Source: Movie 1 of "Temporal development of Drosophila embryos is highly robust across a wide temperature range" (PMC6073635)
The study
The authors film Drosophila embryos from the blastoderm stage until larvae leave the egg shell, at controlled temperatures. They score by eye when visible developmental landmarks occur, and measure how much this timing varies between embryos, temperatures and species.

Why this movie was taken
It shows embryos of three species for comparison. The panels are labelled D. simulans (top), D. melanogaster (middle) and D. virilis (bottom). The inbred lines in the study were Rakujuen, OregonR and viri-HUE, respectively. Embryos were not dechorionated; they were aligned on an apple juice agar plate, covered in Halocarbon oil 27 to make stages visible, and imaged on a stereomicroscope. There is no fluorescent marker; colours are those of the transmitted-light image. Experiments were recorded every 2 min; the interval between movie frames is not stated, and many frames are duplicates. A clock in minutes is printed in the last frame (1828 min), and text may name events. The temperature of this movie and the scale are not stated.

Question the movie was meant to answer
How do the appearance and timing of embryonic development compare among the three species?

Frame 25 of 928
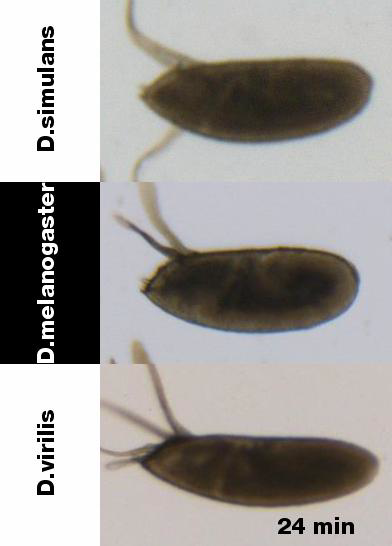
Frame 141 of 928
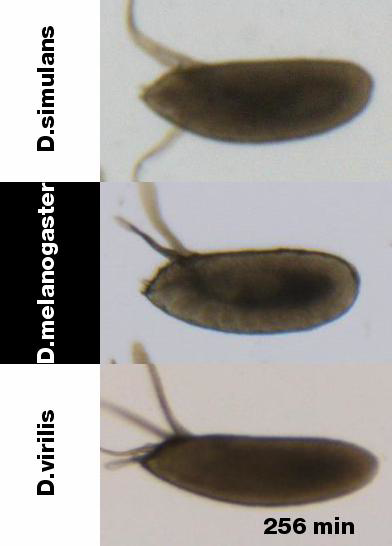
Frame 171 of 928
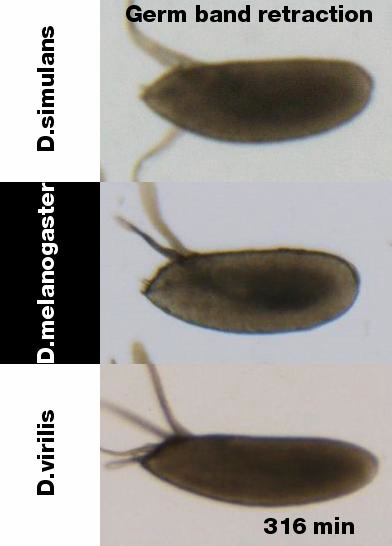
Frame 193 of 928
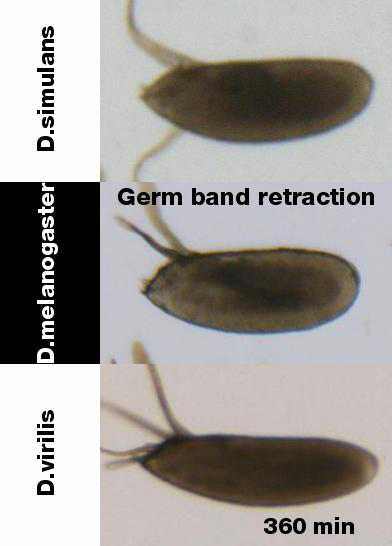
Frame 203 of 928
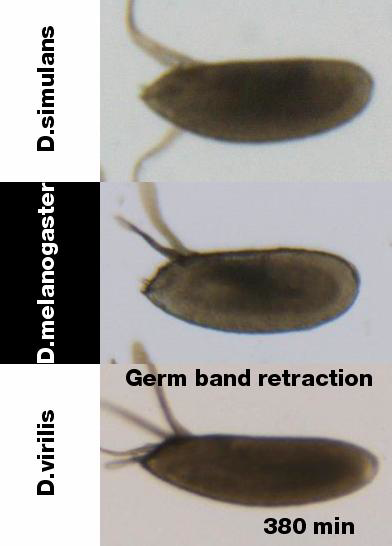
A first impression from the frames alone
D. virilis moves its germ band about twice as slowly, while its schedule is stretched only about 1.2 to 1.5 times. Seen, from the notes' measurements: early extension over a quarter of the egg length takes about 30 min in D. virilis and about 15 in D. melanogaster. The front reaches two-fifths of egg length at about 110-120 against 50-60 min, and most of retraction takes about 150 against 72 min. Each movement is about 2-fold slower. Retraction onset is only 380/320 = 1.19-fold later, and head involution, midgut broadening, filling and hatching are about 1.4-fold later. The interval from the front's arrival to the retraction label is nearly equal in the two species (roughly 265 and 260 min). Inference: morphogenetic speed may depend on tissue tension, viscosity, cell number or egg geometry, partly separately from the clock that starts each phase. Proportional scaling would then hide slow movements balanced by a comparatively short extended-germ-band phase. Low contrast in the brown D. virilis egg and n=1 limit confidence.

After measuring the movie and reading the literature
Slow fly species moves its tissue proportionally slowly
In the one D. virilis embryo filmed, the tip of the folded body tissue passes fixed points on the egg two or more times more slowly than in single embryos of two relatives, but the movement of the tissue itself is delayed and stretched about 1.4-fold, like the rest of this slow species' development.

The germ band folds over the back of the fly embryo and later withdraws. The first reader saw D. virilis do both about twice as slowly as D. melanogaster on a less stretched timetable, and inferred that movement speed is partly separate from the clock. The claim needs replicate embryos and mechanical measurements, and neither exists here: one embryo per species was filmed. What can be tested, separately timed movement and schedule, came out mostly against it.

The edge timing is real. Kymographs show a continuous edge in all three eggs, and the frames agree. Extension from 0.80 to 0.55 egg length takes 19 min in D. melanogaster, 22 in D. simulans and 36 in D. virilis; retraction from 0.45 to 0.70 takes 43, 38 and 110.

Yet these positions mislead. The D. virilis band turns back at 0.38 egg length, not 0.30-0.32, so it is already slowing where the others still run. Over 10-75% of its own travel, extension takes 1.37 times longer and its peak speed is 1.42 times lower; peak edge speed in retraction is equal. The tip also marks retraction onset poorly, because tissue behind it drifts backward earlier. Following that tissue without any threshold, in six windows per embryo, the times of 10, 25, 50, 75 and 90% of the movement are 1.42, 1.40, 1.38, 1.39 and 1.40 times later in D. virilis, and its duration is 190 against 134 min. That is one uniform stretch. The extended phase is not short when measured from each embryo's own turning point.

The paper's populations agree: by eye, 21 C medians give about 1.28 for retraction and 1.31-1.38 for the other landmarks except muscle contraction, which the authors call unreliable in D. virilis. The movie's 1.19 comes from one D. virilis label before its population median. Kuntz and Eisen already reported uniform relative timing across 11 species including D. virilis.

Evidence on the other side remains. The tip spends 2.3-2.6 times longer between fixed retraction positions than in both relatives. The flow pulse is wider in five of six windows, but not the sixth. Dwell anterior to 0.45 is only 1.15-fold longer. A slow-starting tip in D. virilis is therefore possible; so are viewing angle, egg opacity, and oxygen under oil, which alters retraction timing in D. melanogaster.

Seen: slow passage of the tip in one embryo. Untested: tension, viscosity, cell number, or any separate clock. The finding is mostly the known slower pace of D. virilis.

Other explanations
Overlapping contributions, so percentages do not sum to 100.

1. Truly non-uniform retraction with a slow first half in D. virilis (about 12%). For: edge times 2.3-2.6-fold against both mel and sim; wider flow pulse in 5 of 6 windows. Against: threshold-free flow duration 1.42-fold and all quantiles uniform; equal peak edge speed; 1 embryo.

2. View or roll difference altering the tip edge (about 25% as a contributor). For: mel's dorsal cleft opens abruptly and its tissue already drifts 100 min before the tip moves fast. Against: sim gives similar edge times.

3. Mis-tracking in the brown egg: largely rejected. The edge is continuous in three depth bands and visible in raw frames. But the trace was hand-seeded.

4. Time-zero error: furrow and posterior shift are visible in vir by frame 9 (t=-8), in mel at frame 13. Shifts onsets by about 8 min, not durations.

5. Different temperature per panel: would scale all phases alike; cannot be checked.

6. Low oxygen under oil: known to lengthen retraction relative to other stages in D. melanogaster (PMC4670008); no test here.

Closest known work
Nearest: PMC3998915 (Kuntz & Eisen 2014; opened). 11 Drosophila species including D. virilis. Same: D. virilis slower at all temperatures, landmarks at the same relative time across species, including 'amnioserosa exposed' (band retracted to the posterior 30%). My 0.70 EL ratio (1.40) and flow ratios (1.38-1.42) agree. Left as new: only a continuous trace of one D. virilis embryo, whose tip edge passes fixed positions more slowly than that ratio predicts.

PMC4670008 (opened): oxygen gives non-uniform scaling in D. melanogaster, including retraction; no species comparison. 
PMC6643877 (opened by keyword): D. simulans and D. virilis blastoderm atlases; size, shape and nuclear number differ; stops before germ-band movement. 
PMC12527943, PMC12527948 (opened by keyword): fly gastrulation mechanics; no passage on D. virilis found. 
PMC26642: not available. 
Searches 17, 18, 23, 24, 29, 30, 33 found no germ-band speed measurement in D. virilis.

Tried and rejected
Unseeded ridge tracking locked on to the posterior rim; replaced by a hand-seeded corridor. Deep-band ridge following failed in mel and partly in vir. Block cross-correlation was dominated by static speckle in mel and sim; replaced by static-subtracted streak velocity, which detects retraction in all three embryos. My first draft's claim of a 2-3-fold wider flow pulse was narrowed: it fails in 1 of 6 windows, and threshold-free duration is 1.42-fold. Flow onset from one threshold was dropped for cumulative quantiles. 'Equal 260 min interval' rejected: it reverses when dwell is measured from each embryo's own turning point. Speeds in micrometres not computed: no scale.

